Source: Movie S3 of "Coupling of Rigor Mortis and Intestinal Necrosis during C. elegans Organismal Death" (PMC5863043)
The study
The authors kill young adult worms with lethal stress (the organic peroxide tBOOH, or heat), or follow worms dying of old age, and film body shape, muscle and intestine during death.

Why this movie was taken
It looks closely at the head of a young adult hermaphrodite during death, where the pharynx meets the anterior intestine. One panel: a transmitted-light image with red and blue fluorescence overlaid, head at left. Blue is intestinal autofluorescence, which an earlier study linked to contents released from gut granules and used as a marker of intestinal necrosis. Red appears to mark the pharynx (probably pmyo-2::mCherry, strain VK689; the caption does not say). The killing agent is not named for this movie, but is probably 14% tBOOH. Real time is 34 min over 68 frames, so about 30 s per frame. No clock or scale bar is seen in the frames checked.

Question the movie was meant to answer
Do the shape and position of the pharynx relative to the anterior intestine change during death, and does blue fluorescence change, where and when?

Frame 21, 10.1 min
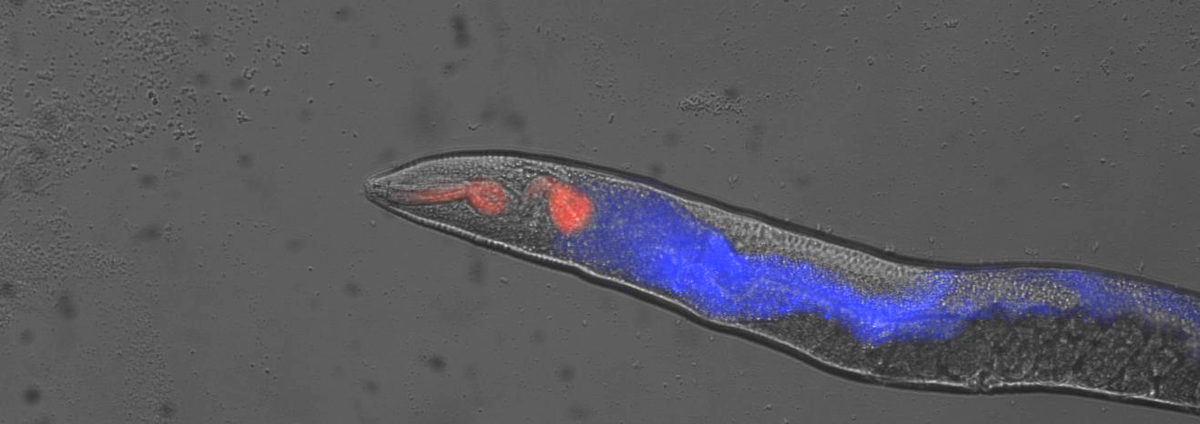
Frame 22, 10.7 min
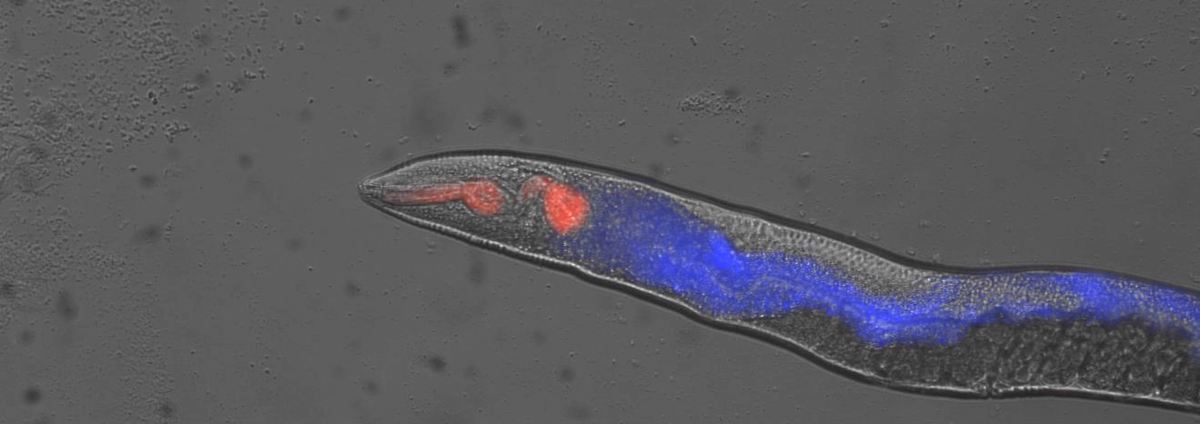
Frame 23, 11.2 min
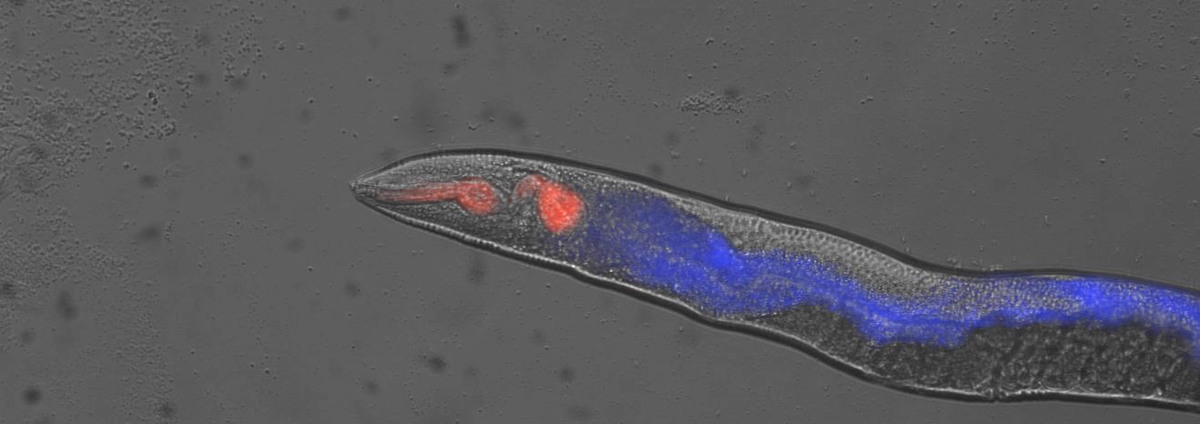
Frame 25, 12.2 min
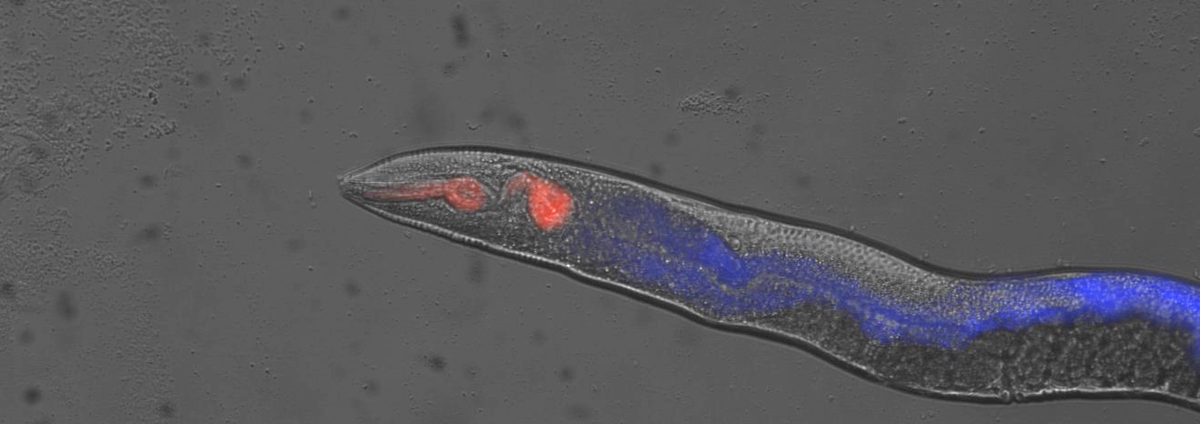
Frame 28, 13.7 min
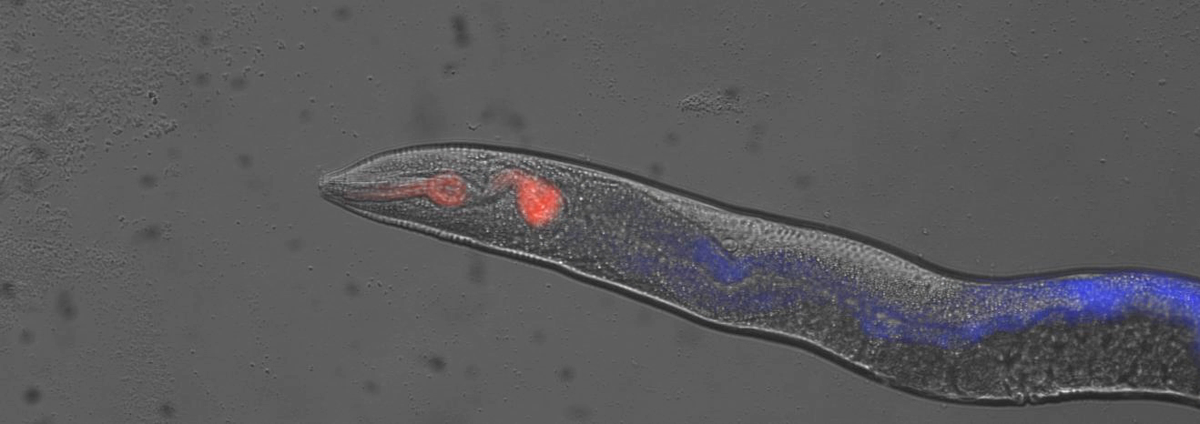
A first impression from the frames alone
One gut cell keeps its released fluorescence for minutes longer than its neighbours. Seen: this patch flares with the general wave but is still clearly fluorescent at 13-16 min, when tissue ahead of it and gut immediately behind it, which lit up later, have already dimmed more. Inference: bleaching under even illumination should remove dye in order of release, so a cell that outlasts later-firing neighbours suggests cell-specific loss, such as a membrane that stays tight longer or a larger dye load. This is one of the few features here that could separate leakage from bleaching. Caveats: a thicker or folded cell, clipping at the peak, or delayed granule rupture would look similar.

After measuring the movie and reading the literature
Lingering glow in one gut patch: mostly brightness
In one poisoned worm, a small patch of glowing gut stays blue one to two minutes longer than the tissue touching it, chiefly because it is the brightest spot there once the image is no longer saturated; it also fades somewhat more slowly than its neighbours, but other stretches of gut fade as slowly, so nothing shows that this cell is special.

What could not be tested comes first. No membrane marker, leak dye or varied light dose exists here, so the proposed cause, a gut cell that stays tight longer, cannot be tested. The patch is also fully clipped in frames 16-20 and partly to 22, hiding its peak and early decay.

As the worm dies, blue dye released from gut granules sweeps backward and then fades. The observation is real: one dorsal patch, about 66 x 22 px, on the inside of a gut bend, stays blue in unregistered frames after its surroundings dim. It falls through level 60 at frame 26.6, against 23.3-24.5 in 5 of 5 nearby regions, three of which lit later. The mid-body stretch lasts longer, and by frames 34-36 a region further back is almost equally bright.

Two things contribute. First, brightness. Sliding the patch's outline over the gut, 0 of 187 unclipped positions were brighter at frame 23. Its excess over the tissue just behind was already 1.55-fold at frame 23, enough by my arithmetic for about three quarters of its lead there, though less, about half, for one region ahead. Part of that excess could itself reflect slow loss during the clipped frames.

Second, fade rate, which counts against a brightness-only account. In a joint fit the patch (0.198 per frame) is slower than 4 of 4 touching regions (0.227-0.292), and pairwise shared-rate fits lose in 5 of 5 comparisons. The difference from tissue behind is modest and depends on the unknown display floor: slower in 6 of 6 windows with no floor, 4 of 6 at the fitted floor, 2 of 6 at a high one. The difference from tissue ahead holds in nearly every window.

That slowness is not peculiar to the patch. 41 of 187 positions fade more slowly, the further-back region is slower in every window at floors 5-20, and rates generally drop from front to back. No slow island follows the patch's outline. I therefore favour a bright patch within a graded fade, about 60%; cell-specific retention is possible at about 12%. Dye load or depth at the bend is inference, as is 'one cell': the wave front stepped down inside the patch.

Movie S1, the only testable other movie, has one similar point, but clipped and unregistered.

The paper uses this movie for pharynx impact; Fig 4A ends at 8 min, Figs 3 and S4 give wave types and timing, and the Fig 1A kymograph already shows uneven blocks. Coburn 2013 reports fading, spread out of the gut and second foci. One patch in one worm adds little.

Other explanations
1. Cell-specific retention (membrane tight longer): about 12%. For: slower than 4 of 4 touching regions in the joint fit. Against: 41 of 187 other placements are slower still; no slow island with the patch's outline in rate maps; by frames 28-31 at c=8 post1 and post2 (0.188, 0.189) are no faster than the patch (0.199). Needed tests, not possible here: membrane marker, impermeant dye.
2. Front-to-back gradient in loss (leakage, stretching on relaxation, uneven light) as the main cause: about 15%. For: joint-fit rates; Movie S1 point rates 0.19 to 0.07 per frame (rough). Against: does not explain why the patch also outlasts post2, which fades more slowly.
3. Delayed granule rupture topping the patch up: about 8%. For: slower early decay (0.184 in 25-28) then 0.221 in 30-33 at c=8. Against: at c=20 there is no such speeding up; clipping hides the key frames.
4. Registration, compression or bleed-through artefact: about 5%. Against: obvious in unregistered frames 23-33; no red there.
Bleaching versus leakage cannot be separated: light dose was not varied.

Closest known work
Nearest: PMC3720247 (Coburn 2013, opened, passages read). Same: the blue burst and front-to-back wave; fading; blue becoming diffuse and spreading from gut to other tissues; a second mid-body focus in some worms; in inx-16 worms the glow only fades during 6 min of filming. Differs: no patch-level fade rates in the passages read. What is left as new is small: one patch in one worm with measured brightness and fade rate.
PMC5863043 (source, opened, passages read): same movie, fade not analysed in the passages read. PMC6718543 (opened, passages read): death fluorescence decays over a few hours, population assays. PMC3735983 (opened, passages read): suggests dequenching on granule lysis. PMC12610399 (opened, passages read): light-induced granule flashes, which its authors call distinct from death fluorescence.

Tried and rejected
Rejected: my first reading that the patch and the tissue behind share one fade rate (shared fit rms 1.78, free 1.38, AIC gap 9.3), and one rate for all seven regions (rms 4.6 versus 1.3). Floors 0-30 tried: the patch/post1 sign depends on floor and window; the patch is slower than antD in 4 of 4 windows at every floor 0-20, than antV in 5 of 5 (4 of 5 at c=20), than ventral in 5 of 5 (4 of 5 at c=12 and 20). Threshold rate maps for Movies S1 and S4 not trusted: muscle GFP clipping, no registration, low resolution. S1 point traces use a background of 21 that over-subtracts (values reach -21), so those rates are rough.

